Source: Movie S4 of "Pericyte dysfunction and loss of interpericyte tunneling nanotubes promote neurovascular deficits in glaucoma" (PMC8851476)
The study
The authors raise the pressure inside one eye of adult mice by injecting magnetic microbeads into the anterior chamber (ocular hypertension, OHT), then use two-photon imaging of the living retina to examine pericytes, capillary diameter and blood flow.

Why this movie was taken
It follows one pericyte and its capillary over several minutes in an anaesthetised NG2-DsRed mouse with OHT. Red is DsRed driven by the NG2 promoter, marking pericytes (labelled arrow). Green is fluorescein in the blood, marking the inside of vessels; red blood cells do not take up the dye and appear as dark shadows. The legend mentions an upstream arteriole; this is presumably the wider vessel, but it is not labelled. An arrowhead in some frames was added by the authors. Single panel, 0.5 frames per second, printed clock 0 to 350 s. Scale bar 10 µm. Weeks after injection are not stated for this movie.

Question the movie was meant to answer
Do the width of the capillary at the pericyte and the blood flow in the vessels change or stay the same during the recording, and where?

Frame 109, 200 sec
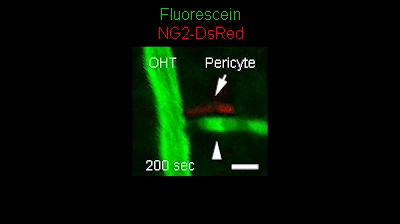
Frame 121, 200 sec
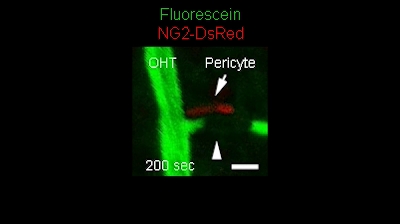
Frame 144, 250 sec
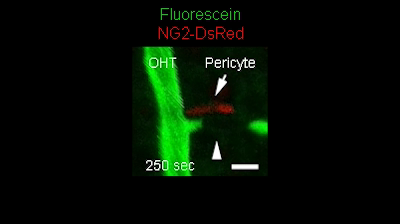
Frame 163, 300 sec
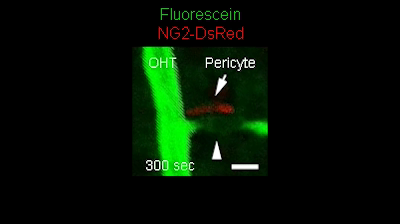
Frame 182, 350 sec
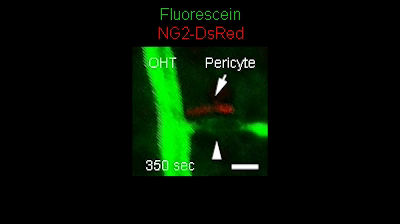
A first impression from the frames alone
The plug excludes a small diffusible dye for over a minute. Sharp plasma edges persist on both sides of an approximately 18 µm dye-free stretch. A small dye, or dye bound to plasma protein, should diffuse this distance through continuous plasma in seconds, and even a large dextran conjugate well within this time (established diffusion reasoning; the dye form is not stated). So almost no plasma sleeve surrounds the contents. Ordinary red cells in file leave plasma gaps; this implies tightly packed cells, a white cell, a platelet or fibrin plug, or a locally closed segment that seals each end.

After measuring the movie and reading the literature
Stuck blood cells keep dye out of capillary
In one recording of a live mouse eye with raised pressure, a small vessel suddenly stopped flowing and a stretch about 19 micrometres long stayed free of blood dye for over a minute, most likely because stuck blood cells filled it, before faint dye showed up in a single frame.

What cannot be tested comes first: no blood cell is labelled, the wall is invisible inside the gap, and there is one event. The contents and cause of the plug are inferred.

The observation largely holds. Flow in the side capillary stops between frames 120 and 121, leaving a dark stretch about 19 um long. In 0 of 34 unique frames (122-162) does its middle exceed 2% of plasma brightness; the mean is about zero and the maximum 1.3%, assuming a linear display. The black level is not clipped, and moving shadows earlier were brighter.

Two details go against the reader. The downstream edge broadens from 0.96 to 2.31 um while the column tapers from about 4.4 to 3.0 um, so edge fits cannot give a dye diffusion rate. And the chosen window ends just before dye appears: from frame 163, 16 of 16 unique frames hold dye, mean 5.8% of plasma. The rise takes one frame, and tissue brightens 1.4-1.8-fold with it. The gap rises more than all 74 overlapping tissue patches, so uniform brightening alone is not enough, but a focus change could be. Real leakage is not excluded.

The interpretation is half right. Continuous plasma would fill the gap in seconds (calculated), so the plug holds very little plasma. A thin film can equilibrate and remain invisible because it is small. The measurement limits volume open to dye; it does not show sealed ends, or require a clot or white cell. Red cells pressed against the wall coat could do it (inference).

Comparison movies support the kind, not the duration. S3 and S8, 2 of 4 opened, show stationary dye-poor stretches for about 1.6 and 12 s; none exceeds a minute. S3 keeps 8-19% dye, so the present plug is darker, which leaves room for a white cell. S3 clears and counted cells follow.

Closure by the pericyte is less likely: the lumen was widest beside it beforehand, dye vanished over 12 um between two frames, and the later ghost is full width. The red layer may be a still, so contraction cannot be judged.

The paper prints this gap at 80 s and the faint refill at 120 s in Fig. 1I, as stalled red cells, without measuring it in passages read. Stationary shadows already define long stalls elsewhere, with mixed cells. This is a new case of a known kind. Raw frames 160-165 and cell labels would settle it.

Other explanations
1. White cell, alone or with red cells: 0.18. For: over a minute; tighter exclusion than S3; neutrophil stalls outlast monocyte stalls. Against: 19 um is long for one cell. No marker. 2. Lumen closed by pericyte or wall: 0.13. For: distal column tapers from about 4.4 to 3.0 um, and lumen cannot be seen in the gap. Against: dye over ~12 um vanished between two frames; lumen was widest (5.4-5.6 um) beside the pericyte just before; later ghost full width. 3. Platelet or fibrin plug: 0.06. Against: sudden arrival from upstream. 4. Gap itself an artefact: 0.03. Separately, about 0.75 that the 163 step is at least partly a focus, gain, dye-level or splice effect; untestable without raw data.

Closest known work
Nearest: PMC10495839 (opened, passages): two-photon with dextran in brain; long stalls are defined by a shadow continuously present at the same position; most last <8 s. Same appearance; larger dye, other tissue, no dye-volume argument in the passages read. PMC8851476 (source, opened): same event, read as RBC stall. What is left as new: only the number, under 2% dye for about 75-80 s with a small dye in one retinal capillary. PMC11537984 (opened): stalls as shadows in dye-filled plasma; neutrophils and monocytes could explain half, rest possibly RBCs. PMC9057602 (opened): neutrophils stalled near pericytes, some with RBCs. PMC13334891 (opened review): plugs of leukocytes, RBCs, platelets or fibrin. PMC8962364 (opened): stalling after pericyte loss. PMC10519276 (abstract only): densely packed RBCs in kidney vessels.

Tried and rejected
Edge-fit diffusion: distal broadening is real but confounded by tapering. Black clipping: rejected. Uniform gain as the only cause of the 163 step: not supported (gap rise above 74 of 74 overlapping patches). Lateral drift: red shift <=0.05 px, weak because red may be a still. Pericyte shape as evidence of contraction: unusable for the same reason. First green-texture correlation was dominated by the printed label; repeated in text-free areas. Transverse widths inside the empty gap ignored. S8 flank backgrounds on one side hit the bright arrowhead (107, 181) and were dropped.

